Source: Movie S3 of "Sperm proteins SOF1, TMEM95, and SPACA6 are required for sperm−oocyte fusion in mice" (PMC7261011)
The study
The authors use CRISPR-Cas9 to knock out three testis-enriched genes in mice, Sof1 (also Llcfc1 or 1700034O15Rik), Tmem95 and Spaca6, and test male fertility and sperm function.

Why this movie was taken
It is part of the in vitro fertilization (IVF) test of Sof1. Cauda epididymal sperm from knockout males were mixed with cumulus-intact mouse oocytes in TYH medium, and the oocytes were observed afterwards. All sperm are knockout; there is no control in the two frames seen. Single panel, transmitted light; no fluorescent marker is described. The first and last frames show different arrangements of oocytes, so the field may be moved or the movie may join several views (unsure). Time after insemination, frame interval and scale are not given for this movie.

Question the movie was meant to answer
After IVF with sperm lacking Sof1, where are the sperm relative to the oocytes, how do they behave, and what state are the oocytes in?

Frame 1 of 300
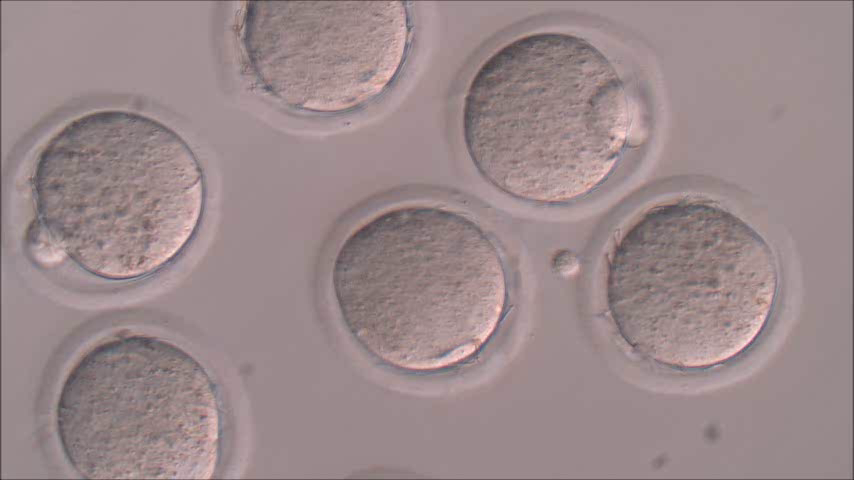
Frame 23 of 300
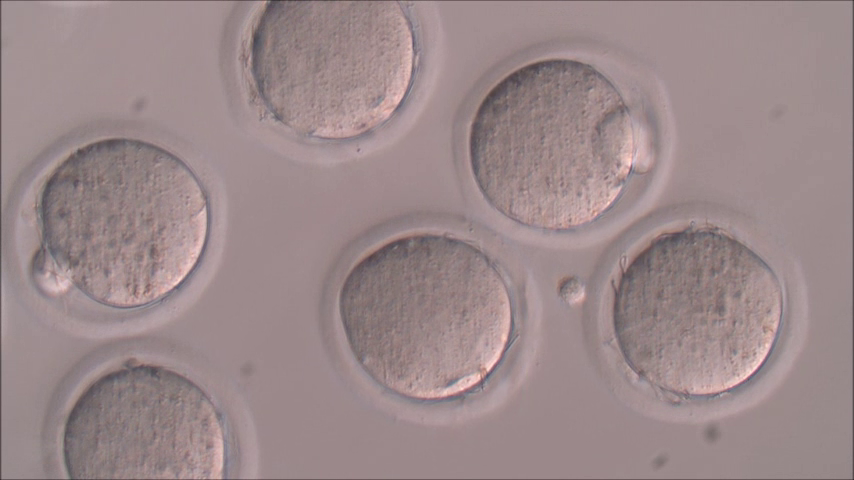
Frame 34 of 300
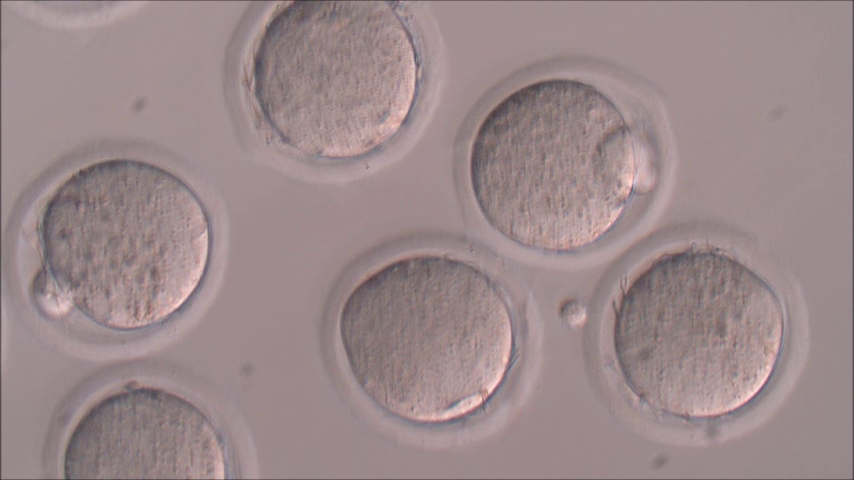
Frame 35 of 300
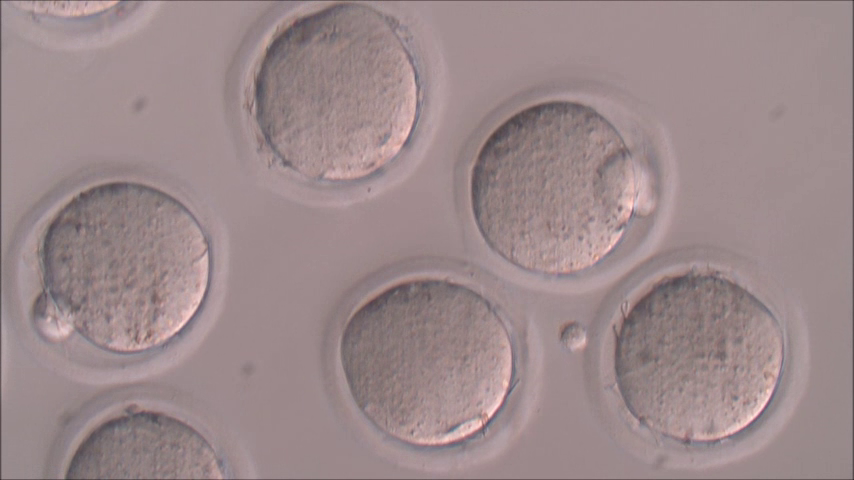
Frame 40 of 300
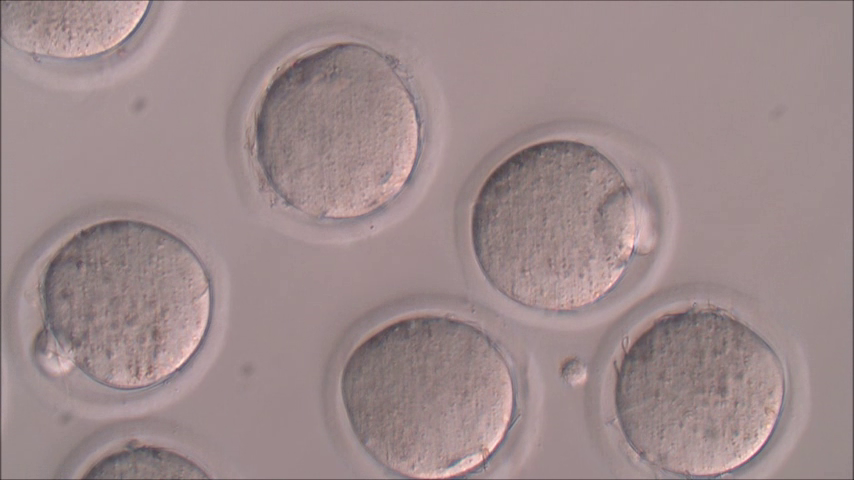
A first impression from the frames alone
Most sperm beneath the zona are still, while anchored sperm outside some coats keep beating. Frames show several tails per egg inside the coat that hold their shape. Anchored tails outside the second-group eggs change shape while nearby granules stay sharp (about 171-300). One first-group tail beneath the zona also changes shape (about 5-27), so stillness there is not absolute. Inference: crossing the coat may be followed by membrane tethering, confinement, energy loss or a local quenching of motility. If knockout sperm stop without fusing, immobilisation is separable from fusion. The two outside sperm seen in the first group were still, so the contrast is not perfect.

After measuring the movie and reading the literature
Most trapped sperm still here, not everywhere
In this movie 13 of 20 measured spots with sperm trapped under the egg coat were still while two sperm clearly outside kept beating, but sperm under the coat move in the paper's four other movies, so being inside the coat does not always stop a sperm.

The tests that would show why sperm stop are missing: no sperm is seen to stop, and the movie has no insemination time, viability dye, fusion marker or wild-type control. What follows concerns movement only.

Sperm lacking SOF1 cross the egg coat, rarely fuse, and pile up against the egg. The first reader saw that most trapped sperm look still while some outside keep beating. Stage drift and rocking of single eggs, up to about 3 degrees, had to be removed first. I aligned each egg on its own cytoplasm and compared change with leftover jitter. Of 20 perivitelline regions in six eggs, 13 were still, 5 intermediate and 2 moving, including the tail of egg E that the reader named. Both clear outside regions moved (12.5 and 55.2), and one tail visibly sweeps. The contrast is not clean: one inside region (9.6) overlaps a possible outside one (9.2), and simpler measures overlap more. The two still outside sperm of the first group were not measured.

The other movies limit the meaning. Inside regions moved in all four, 7 of 11 scored, with 1 intermediate and 3 still. That includes 4 of 4 regions after mating with Sof1-null males. Many were picked from motion maps, so they prove that movers exist, not how common they are. Against this, one Tmem95 egg does show the split (inside 0.9, outside 24.5), and one outside sperm in sm01 was only intermediate (4.1). Being inside the coat, or lacking SOF1, therefore does not stop every sperm at once; a delayed effect of entry remains possible.

The best reading is ordinary: trapped sperm stop one by one, and most in view have stopped. I give it about 50%. Confinement, egg binding, exhaustion, cooling or death could contribute, and cannot be separated here.

The paper reports accumulation (Fig. 1E, Movie S3), binding, failed fusion and normal free-swimming motility. In the passages, legends and Figs 1, 3 and 4 that I opened, it does not say whether trapped sperm beat. The nearest known work, an eLife 2024 paper, shows sperm moving in the perivitelline space and, 20 minutes later, still with a contracted midpiece. An EMBO Reports 2025 paper notes that this arrest was also reported in some non-fertilizing sperm. Left as new is only that Sof1-null sperm can lie still there too. Timed imaging from entry, with midpiece, fusion and viability dyes, would decide whether it is the same arrest.

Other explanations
1. Confinement, crowding or oolemma binding damps beating, or hides it from view: about 25%. For: narrow space, heads on the egg; 5 of 20 regions intermediate. Against: 7 of 11 perivitelline regions in other movies move.
2. Death, energy loss or cooling: about 15%. Needs a viability dye and temperature record, neither available. Against as a whole-dish effect: outside sperm and 2 inside regions move in the same movie.
3. Local quenching by entry itself: about 5% as an immediate, general effect. 4 of 4 Sof1-null perivitelline regions in sm01 and sm02 move, but they were chosen partly for motion; a slow effect cannot be excluded.
4. Focus, drift or rocking makes the contrast: about 5%. It survives per-egg registration, but weak motion remains uncertain.

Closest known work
Nearest: PMC11560130 (eLife 2024, opened in part). Acrosome-reacted sperm move in the perivitelline space, and in the example shown had stopped 20 min later with midpiece contraction (23 oocytes, 69 sperm analysed). Same: standstill under the coat. Differs: reporter sperm not knocked out for a fusion gene; midpiece measured.
PMC12894720 (EMBO Rep 2025, opened in part): follows over 100 sperm entering the space and states that the motile-to-immotile transition was also reported in some non-fertilizing perivitelline sperm. So standstill without fertilization is already in print. Differs: not fusion-null sperm.
PMC7093486 (opened in part): Spaca6-null accumulation, with video; no beating data in the passages read.
PMC7295574 (opened in part): Tmem95-null accumulation, fixed-egg video; no beating data in the passages read.
PMC4990900 (search abstract only): a flagellar beating mode that induces fusion.
Left as new: only that still perivitelline sperm are also seen when the sperm lack SOF1; no mechanism.

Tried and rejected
Tests needed but impossible here: a viability dye, a fusion marker in these eggs, midpiece or calcium imaging, timed imaging from entry, and a wild-type movie (none among the five). Whole-field registration was confounded by rocking eggs. Raw SD ratio and unrepeatable fraction overlap between inside and outside and are biased by strong oolemma edges, so I used a gradient-corrected index. Frames 284-300 were not used: focus change, poor fits. The second sm01 window (330-345) has a stage jump of about 42 px and was not scored in the final index. A68 top region: focus change, not scored.

